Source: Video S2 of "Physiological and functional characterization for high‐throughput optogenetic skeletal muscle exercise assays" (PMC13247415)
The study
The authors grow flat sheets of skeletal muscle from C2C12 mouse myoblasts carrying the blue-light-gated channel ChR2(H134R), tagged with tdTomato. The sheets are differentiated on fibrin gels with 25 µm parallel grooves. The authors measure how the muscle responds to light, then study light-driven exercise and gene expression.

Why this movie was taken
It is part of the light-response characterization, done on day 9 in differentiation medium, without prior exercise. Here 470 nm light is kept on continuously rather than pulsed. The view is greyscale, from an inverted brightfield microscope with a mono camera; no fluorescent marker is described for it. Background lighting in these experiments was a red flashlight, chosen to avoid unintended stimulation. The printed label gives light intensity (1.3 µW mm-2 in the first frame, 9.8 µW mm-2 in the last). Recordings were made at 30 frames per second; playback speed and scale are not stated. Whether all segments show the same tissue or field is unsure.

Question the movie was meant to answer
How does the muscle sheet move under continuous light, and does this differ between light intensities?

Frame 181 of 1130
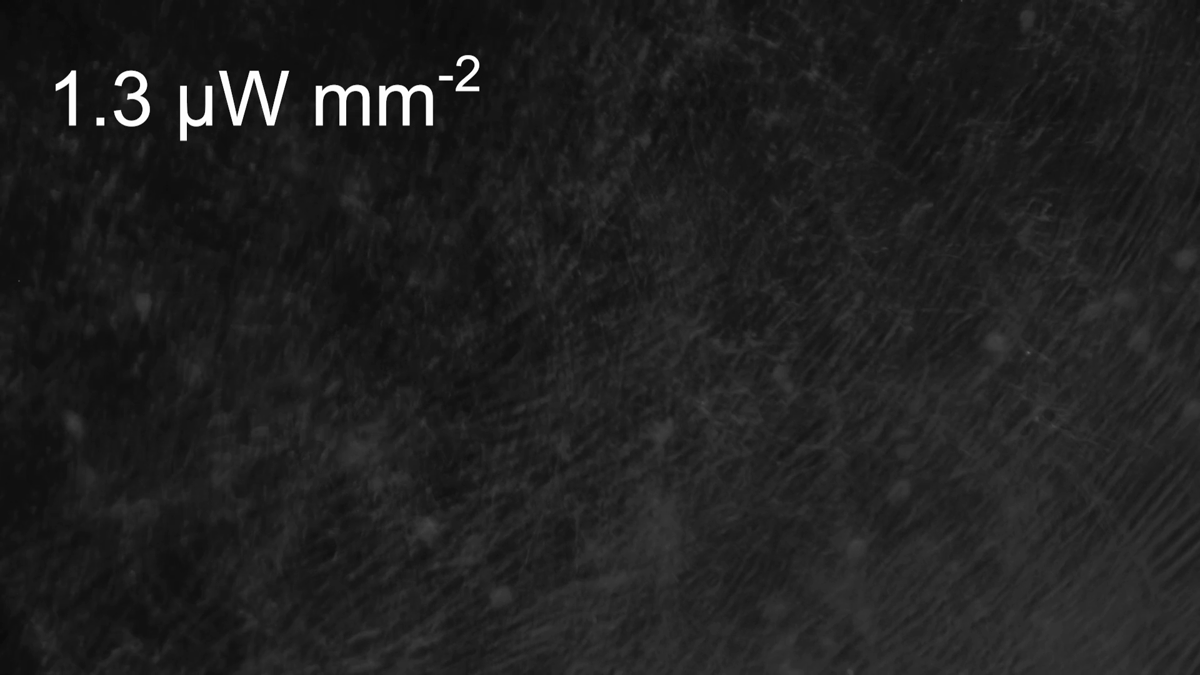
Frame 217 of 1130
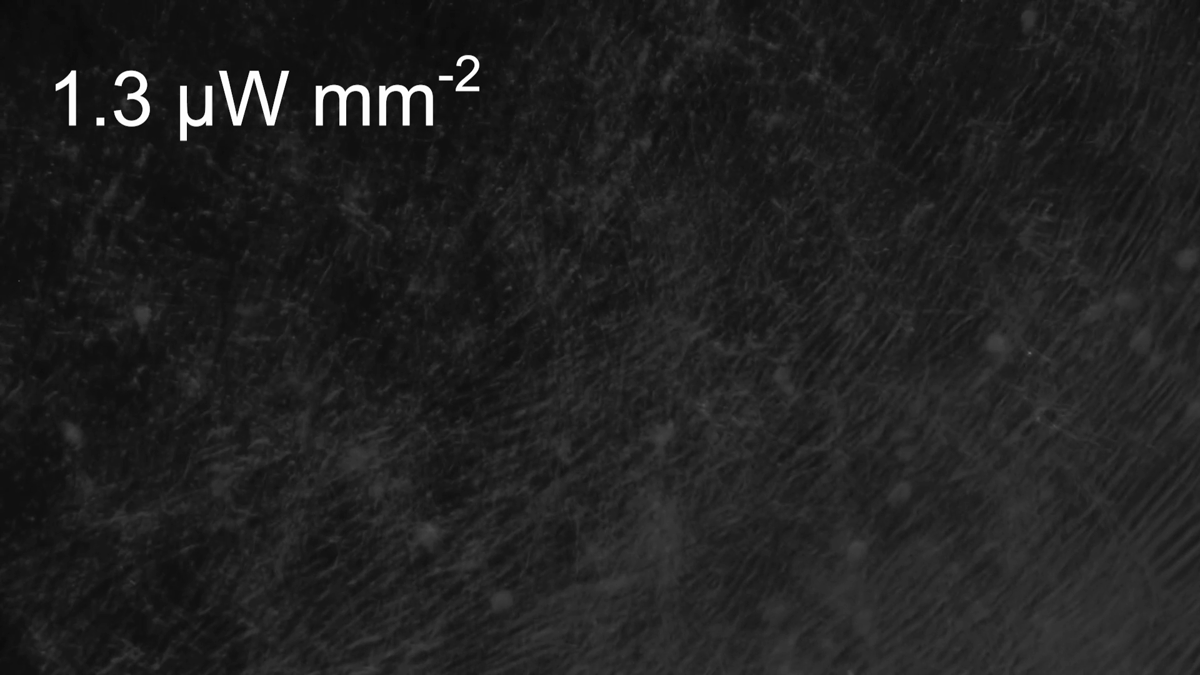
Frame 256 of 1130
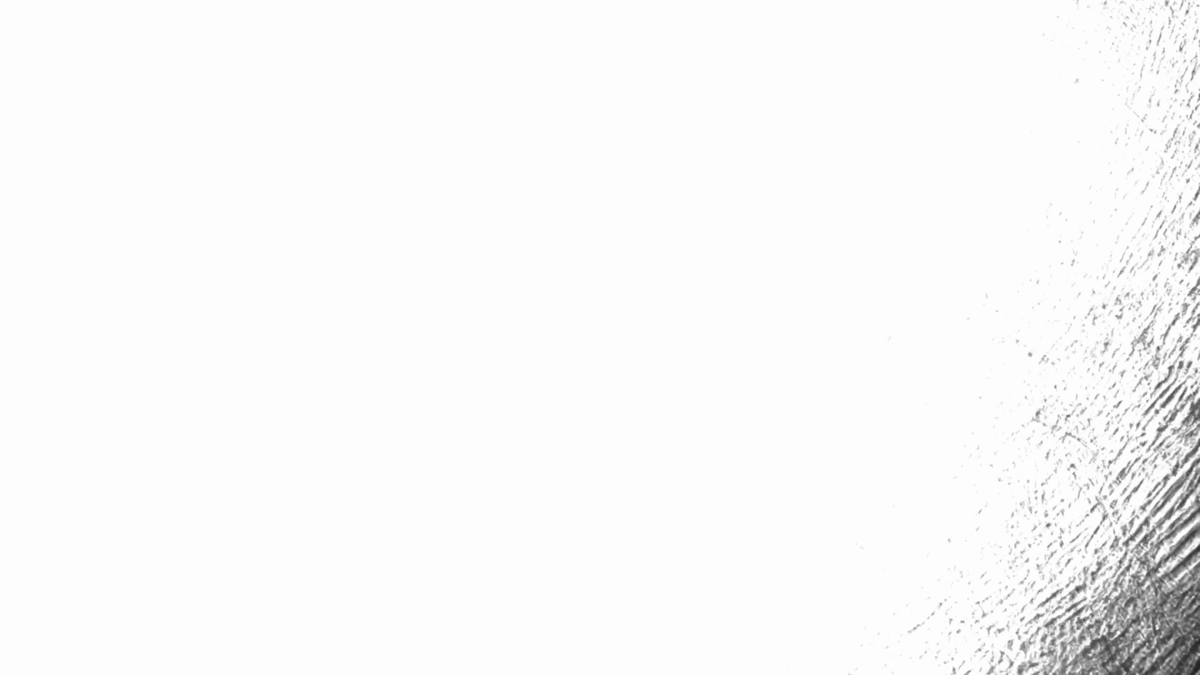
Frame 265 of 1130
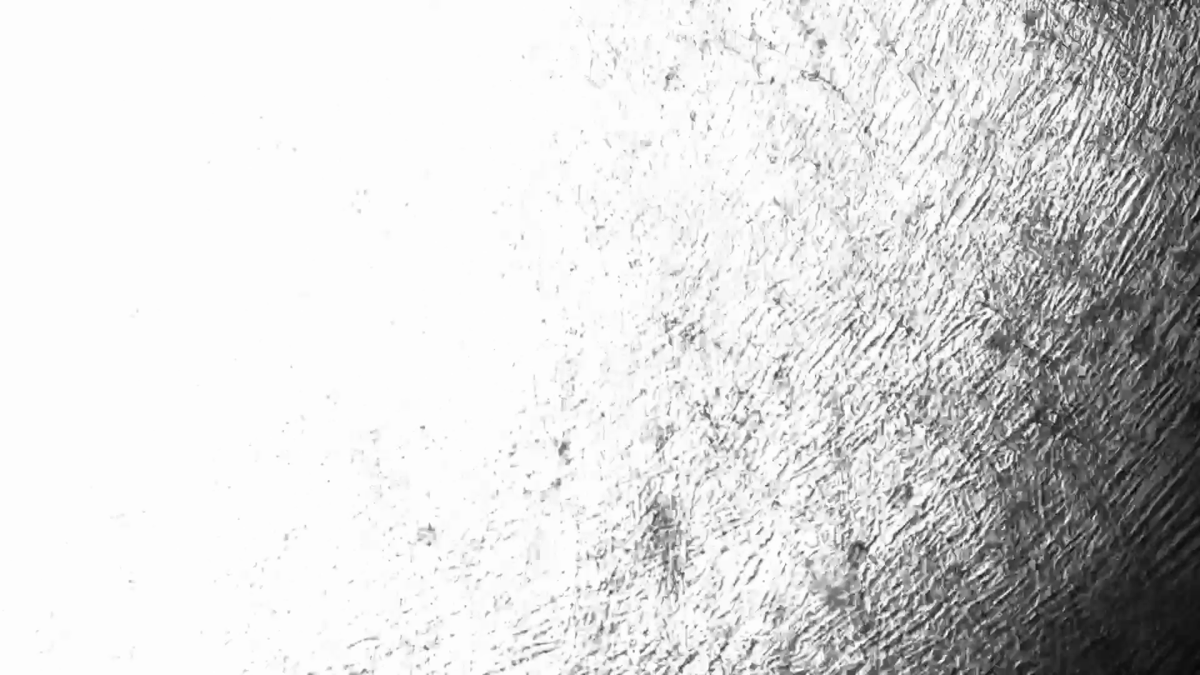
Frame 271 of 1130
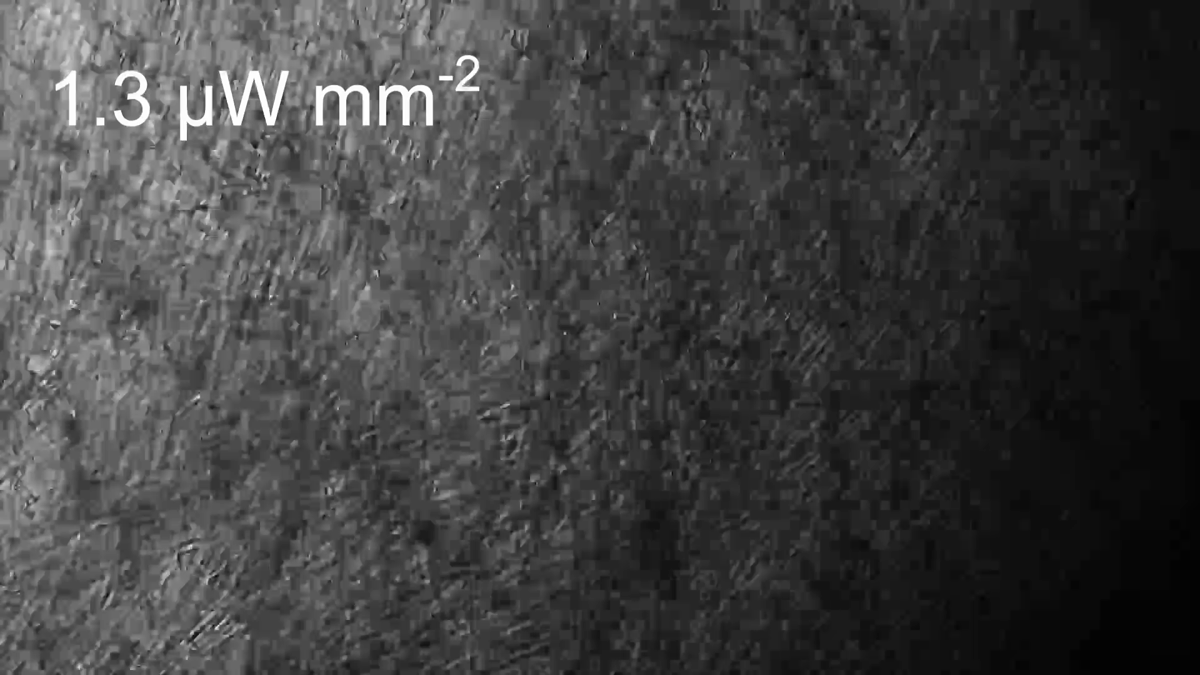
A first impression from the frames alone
The dark beat may continue through light onset, with light inserting one extra twitch per cycle. Seen: dark peaks at about 63, 90, 120, 150, 178 and 207 are 27 to 30 frames apart. After light onset, one subset of peaks (269, 298, 329, 361, 393, 425) is spaced 29 to 32 frames, and 207 to 269 is 62 frames, or two cycles of 31 with one hidden by glare. The remaining peaks (about 260, 319, 350, 377, 413) each fall 9 to 16 frames before a member of that subset. The intervals once the view clears are 21, 10, 21, 11, 16, 16, 20, 12, and successive pairs sum to 31 or 32. This refines the earlier reading of a pacemaker that simply runs faster. Inference: the original pacemaker may keep nearly its own period and phase, while weak steady ChR2 current lets a second spike occur, either as an early spike in the same cells or from a second group of myotubes. Peaks were read to about 1 to 2 frames, the cycles are few, and the subset was chosen after the fact.

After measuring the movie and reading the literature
Weak light adds a second, oppositely travelling twitch
In one sheet of lab-grown mouse muscle, all six twitches seen in the dark moved the right side of the view first, but under weak steady blue light nine successive twitches alternated between left-first and right-first, giving about two twitches per old cycle.

Three limits first. This is one trial; movement order only stands in for electrical order; and no control isolates ChR2 current, so the cause is inferred.

In the dark the sheet twitches like a clock, every 29.2 file frames, six beats. Under 1.3 µW/mm² of steady light the twitches pair up: intervals near 10-11 and 20-21 frames alternate, slip once to 16 and 16, then resume. Neighbouring intervals are anticorrelated (r = -0.82, p = 0.017) and pair sums are tighter than shuffling gives (p = 0.019; 0.07 without the first, poorly exposed beat). The first reader's timings hold.

The reader took the later twitch of each pair for the old beat. I tested this by asking which side moves first. In the dark the right leads in 6 of 6 beats by centroid, although two are near-ties by onset. In light the order flips in 9 of 9 successive beats. Timing maps of 4 of 4 early twitches match the dark map (r 0.96 to 0.99); 5 of 5 late ones are reversed (-0.66 to -0.91). Three reference frames, both halves of the field and raw images without tracking agree. So the early twitch has the dark signature and the late one is the addition. That supports one extra twitch per cycle with a different order, and reverses the reader's assignment. Phase continuity is not supported: the projected dark beat falls between the two twitches of the early pairs, and glare hides at least one cycle.

A second site awakened by light is my favoured cause. Late beats kept a 31 to 32 frame rhythm while early beats jittered. A returning wave remains open: the one cycle that suggests a separate clock (slope -1.04 with it, -0.21 without) is also the one where the early twitch spread slowest, as a delayed echo would need (r = 0.92 with it, -0.36 without). That cycle cannot decide.

At 7.4 µW the order is mixed, and neither brighter trial shows significant pairing. At 9.8 µW 7 of 8 beats are left-first after a single right-first dark beat, with small lags; this is suggestive only. Video S1 cannot test the effect.

The paper reports and plots only mean frequency. Light-made ectopic activity is known in cardiac monolayers (PMC12779268), and spread between cultured myotubes is known (PMC5095645). Nine searches of open papers found no alternating opposed twitches in skeletal sheets, a limited search. Voltage or calcium imaging of the whole well would separate a second site from an echo.

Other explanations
1. Echo or re-entry (about 30%): the right-to-left wave returns left-to-right about 10 frames later. For: opposite order and short coupling (9.9-11.2 in 4 of 5 pairs). The one long coupling (15.7) followed the slowest-spreading early beat (+2.9); early-beat delay and coupling correlate at +0.92 over 4 cycles, as an echo predicts, but at -0.36 without that cycle. Against: late-to-late timing held at 31.8 through it. Not excluded.
2. One faster pacemaker, or a second spike from the same place (about 5%): against, reversed order in 5/5 late beats.
3. First reader's version, the 269/298/329/361/393/425 subset being the persisting dark beat (about 5%): against, all five readable members run opposite to the dark beats, and the dark clock misses them by 4 to 13 frames. For: they are the more regular set.
4. Mechanical or tracking artefact, e.g. leftover shortening (about 5%): against, beat 392.7 starts from a relaxed sheet and is still left-first; order also shows in relaxation and in raw image decorrelation, three references and both halves. For: lags of 1-3 frames are near the 2-frame sampling step, and peak displacement maps hardly differ between the classes (r 0.94).
5. Camera timing: the dark camera interval is longer, with every third kept frame repeated. This blurs dark onsets but cannot make the order alternate in light.

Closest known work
Nearest opened: PMC12779268 (passages). In rat heart-cell monolayers, steady local optogenetic depolarisation creates ectopic waves and induced pacemaker activity. Same: steady light makes a new site. Different: heart cells, patterned light, no alternation with a standing skeletal pacemaker in the passages read.
PMC10427763 (passages): single ChR2 myotubes cycle under continuous blue light; no sheet-wide order.
PMC5095645 (passages): potentials propagate between electrically connected rat myotubes; no light, no reversal in the passages read.
PMC13247415 (source): same movie, frequency rise only.
Abstract only, not opened: PMC6130777 (ectopic waves from depolarised cardiac areas), PMC4475236 (ChR2 skeletal muscle, pulsed).
Left as new: paired twitches of opposite order in a cultured skeletal sheet under steady weak light, in one trial.

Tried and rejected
Phase continuity across the glare: untestable, projected dark beat lies between the twitches of the early pairs.
Peak displacement maps: early-late r 0.94, dark resembles both (0.95, 0.96), so they do not separate the classes; only timing maps do.
Pairing at 7.4 and 9.8 µW: not significant (pair-sum p 0.11 and 0.42).
Direction at 7.4 µW: of 10 beats, sign agrees across three references and both halves in 6 (5 left-first, 1 right-first), the other 4 are inconsistent.
Direction at 9.8 µW: 7 of 8 left-first in every reference and half; beat 970 is a near-tie. The dark comparison is only 1 beat before each of these trials (both right-first, +0.4 to +0.7).
Separate clock versus echo: both hinge on one cycle, undecided.
Hidden left twitch between dark beats: none, quiet left motion at most 0.55 px.
Direction during glare: right edge only, unusable.
Absolute rate: file frame rate unknown; 30 fps gives 1.0 to 2.0 Hz, 60 fps gives 2.1 to 4.0 Hz.

